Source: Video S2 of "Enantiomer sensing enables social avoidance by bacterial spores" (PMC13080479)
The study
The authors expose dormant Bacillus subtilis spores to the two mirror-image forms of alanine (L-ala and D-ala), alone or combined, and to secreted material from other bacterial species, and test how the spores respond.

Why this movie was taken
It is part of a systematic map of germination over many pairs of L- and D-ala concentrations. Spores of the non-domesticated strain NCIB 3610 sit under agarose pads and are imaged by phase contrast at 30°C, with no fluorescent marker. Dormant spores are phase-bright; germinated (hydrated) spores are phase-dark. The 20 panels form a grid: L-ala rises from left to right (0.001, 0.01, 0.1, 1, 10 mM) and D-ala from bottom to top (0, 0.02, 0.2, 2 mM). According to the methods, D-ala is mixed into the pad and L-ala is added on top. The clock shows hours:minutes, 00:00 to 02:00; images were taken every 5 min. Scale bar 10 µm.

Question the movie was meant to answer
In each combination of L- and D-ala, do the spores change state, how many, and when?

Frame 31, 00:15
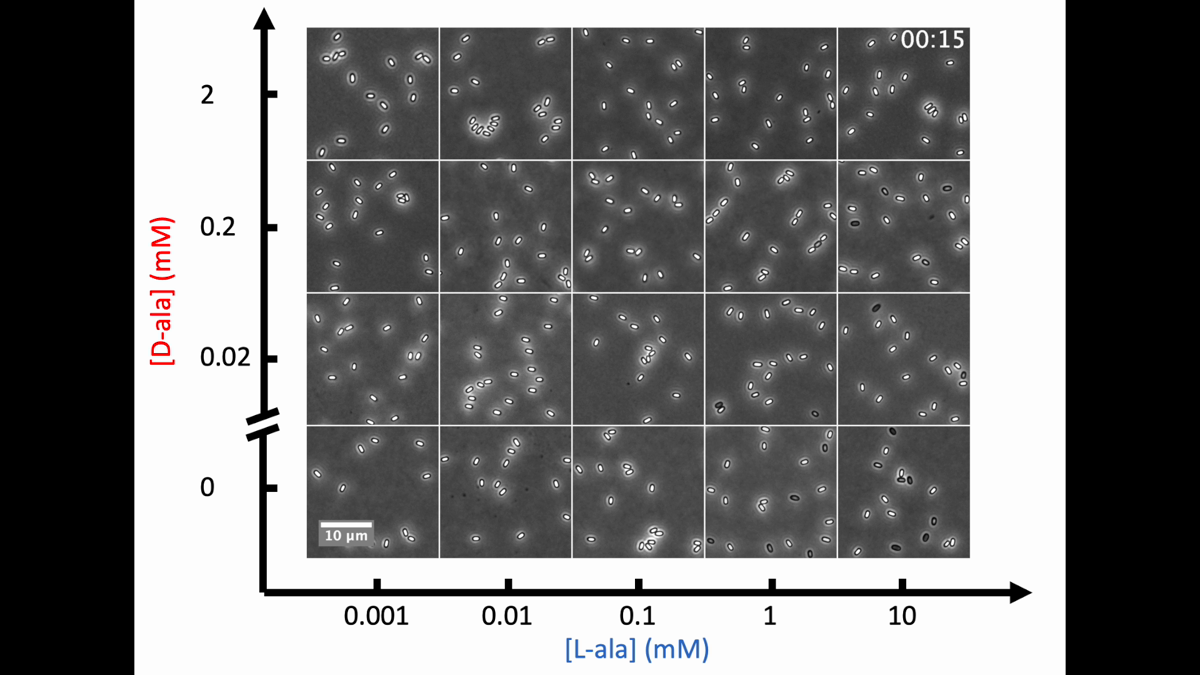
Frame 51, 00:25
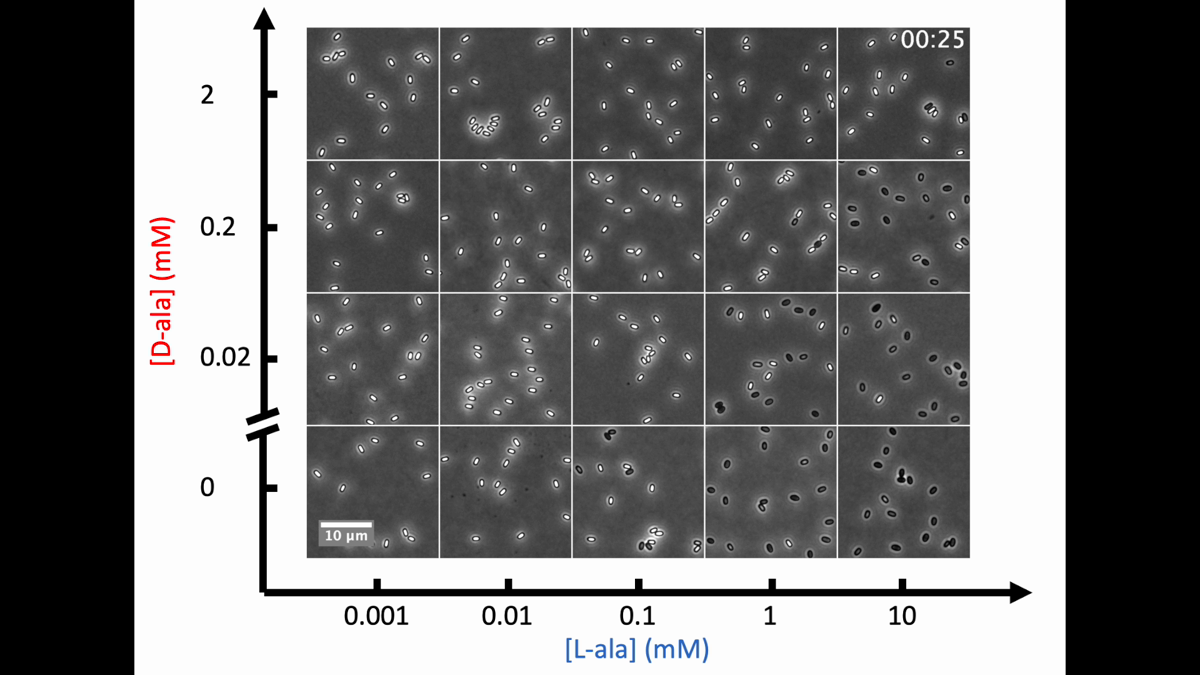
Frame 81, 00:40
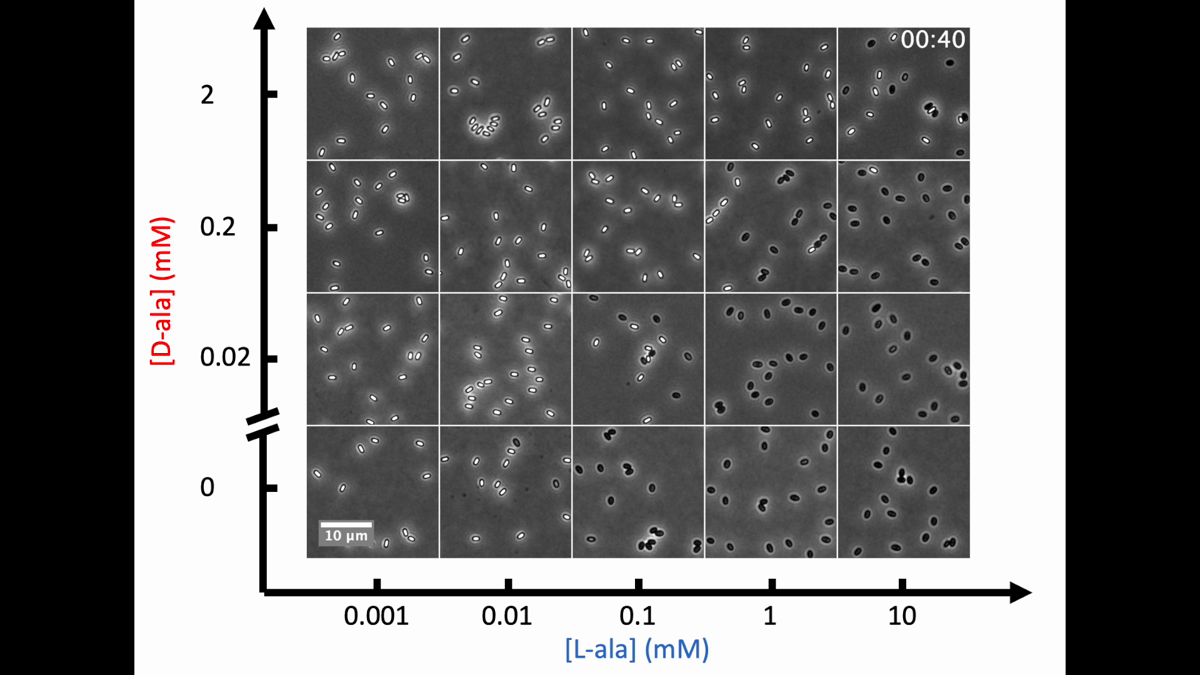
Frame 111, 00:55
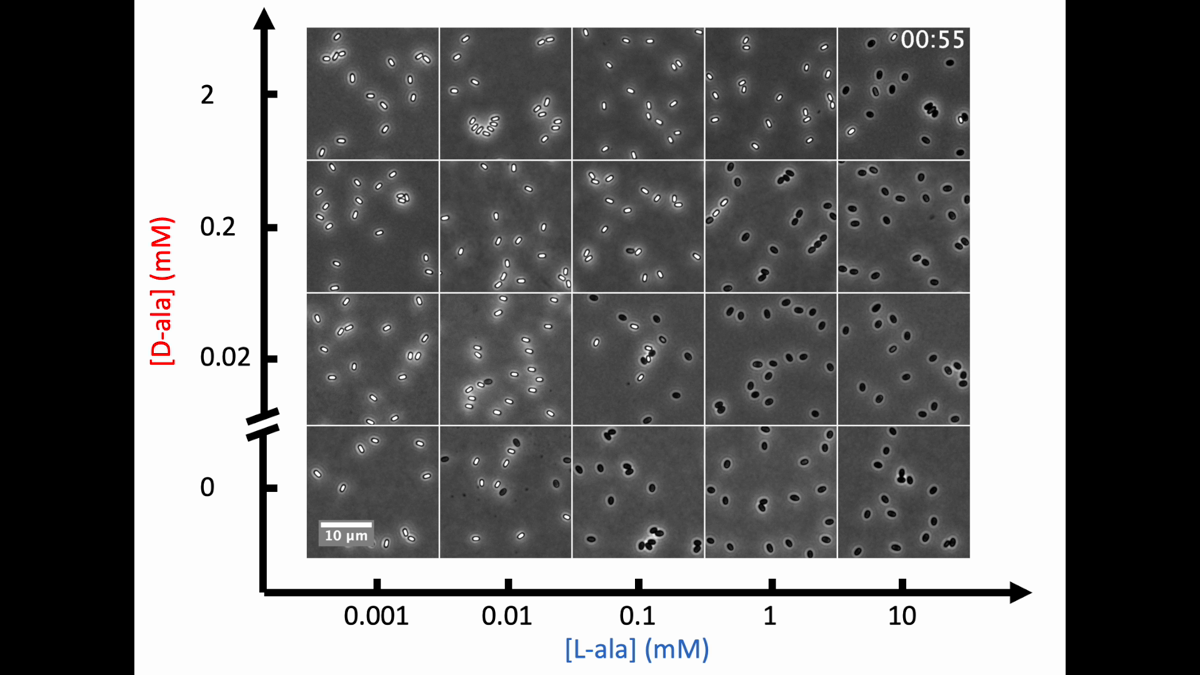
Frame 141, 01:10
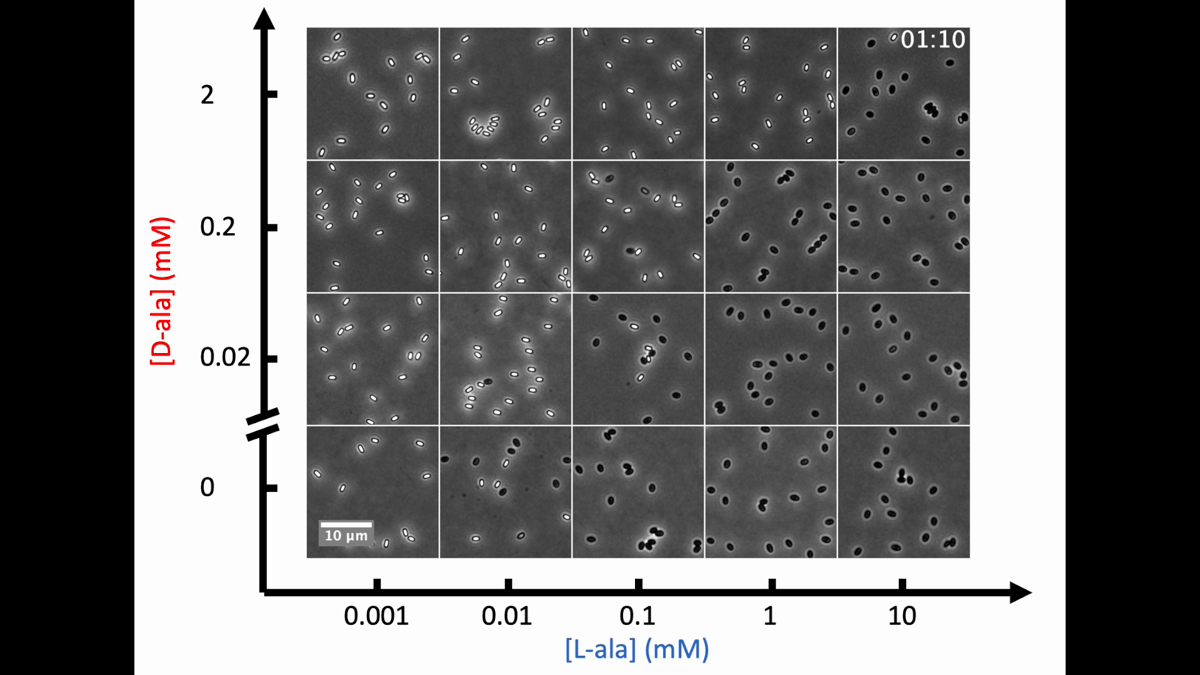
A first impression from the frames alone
Adding 0.02 mM D-alanine acts like diluting L-alanine by somewhat less than tenfold, and ratio sensing has an absolute floor. Seen: panels with 0.02 mM D-alanine roughly resemble, and often slightly outpace, the D-free panel one tenfold L step lower (0.1/0.02 ends with one holdout, whereas 0.01/0 ends at 10 of 13). Each further tenfold of D costs about another tenfold of L. Inference: this is what simple competition, effective L = L/(1+D/Ki), predicts if Ki is in the low micromolar range. The same equation explains why the ratio rules when D is present but 0.001 mM L alone fails. It gives a one-parameter prediction for the whole map. The Ki is a rough estimate from the grid, not a measurement.

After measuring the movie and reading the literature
Micromolar D-alanine dilutes spores' L-alanine signal about fourfold
For sleeping bacterial spores, a trace of mirror-image alanine (0.02 mM) acts roughly as if the wake-up alanine had been diluted four- to fivefold, as competition for one receptor predicts, and the source paper already fits and plots this.

Spores of Bacillus subtilis wake on L-alanine and are held back by D-alanine. The first reader saw that adding 0.02 mM D-alanine resembles lowering L by somewhat less than tenfold, and that each further tenfold of D costs another tenfold of L.

What speaks against the wording comes first. None of the three 0.02 mM D panels significantly outpaces its D-free partner (p=0.49, 0.14, 0.07). The 0.5:1 panels cannot be ordered against 0.001 mM L alone (6 of 54 vs 0 of 9, p=0.58). D also leaves a few minutes of delay at 10 mM L: mean lag 22.8 min with 0.02 mM D and 25.3 with 0.2, against 18.0 without (p=0.033 and 0.005). Competition predicts only part of that; pads were not replicated in the movie.

The pattern itself is there. I scored 316 spores in 20 panels; 160 germinated. With 0.1 mM L plus 0.02 mM D, 10 of 11 germinate, median 40 min; with 0.01 mM L alone, 9 of 12, median 65. Panels of equal ratio agree over tenfold and hundredfold changes in dose (p=0.42-0.98).

One competitive constant describes all lags: Ki 6.3 uM (4.5-9.6), a 4.2-fold dilution by 0.02 mM D. It is 6.4 for isolated spores and 7.4 if five halo spots are kept. The exponent on D is 1.02 when freed, and non-competitive inhibition fits far worse. This is a kinetic signature; the movie does not show binding or name the receptor.

The floor is only partly explained. Failure at 0.001 mM L (0 of 9) reflects the L dose response, not Ki. Nor is it shown to be absolute: 0.005 mM L, weak at two hours in Fig. S2A, reaches about 39% at 12 hours on another medium in Fig. S3.

The source paper already contains the result. It writes the same equation, fits it to 36 conditions, reports kd 0.0052, and collapses rates onto L/(D+0.005 mM) in Fig. S2C. Fig. S1B shows inhibition at low-micromolar D in gradients.

One residue remains: a Hill exponent of 1.36 fits better than the hyperbola (nll 349.7 vs 355.6), hinting at a threshold after binding. One field per panel cannot settle it, and threshold models exist.

Verdict: careful observation, main mechanism right, already published here. Low interest.

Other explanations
1. Non-competitive inhibition alone: rejected, nll 436.3 vs 360.8. About 0.01.
2. Competition plus a small delay L does not rescue: fitted delay 2.6 min, nll gain 1.4 for one parameter, not significant. For: pooled 10/0.02, 1/0.02 and 10/0.2 have mean lag 24.5 vs 19.7 min for 1/0 and 10/0, p=0.002, and maximum rate at 10 mM L looks lower with D in Fig. 2F and S2C (by eye). Against: these panels have lower effective L, so some delay is expected, and each is one pad. About 0.2 as an addition.
3. Order of addition (D pre-mixed, L from the top): could shift lags by minutes; not tested. About 0.1 as contributor.
4. Small samples (9-19 spores): limits each pair, but cannot make the diagonal, which the paper shows with n>=2 experiments of N>=250.
5. Spore racemase making D from L: no evidence, not tested.

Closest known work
PMC13080479 (source, opened): same strain, data, equation and constant. Left as new: only an agreeing estimate from single-spore lags instead of maximum rates.
PMC8617281 (opened passages): calls D-alanine a competitive inhibitor of L-alanine, citing Woese 1958; D titrated at fixed 1 mM L; D also blocks L-leucine germination in a gerAB mutant. No enantiomer grid or Ki in passages read.
Ref 26 of the source: its constants are quoted in Table S1; original not opened.
PMC12077093 (opened passages): receptor occupancy feeding a threshold, leaving spores dormant at low dose; no D-alanine passage seen.
PMC5983566 (opened passages): GerAA alleles at saturating L; not close.

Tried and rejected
Peak-based segmentation marked halos, replaced. Non-competitive model rejected; free D exponent, row-wise Ki and fixed D delay gave no significant gain. 'Often slightly outpaces' for 0.02 mM D: not significant in 0 of 3 pairs once false objects were removed, that is, none reaches p<0.05. Search for a separate paper on the enantiomer grid: none found.

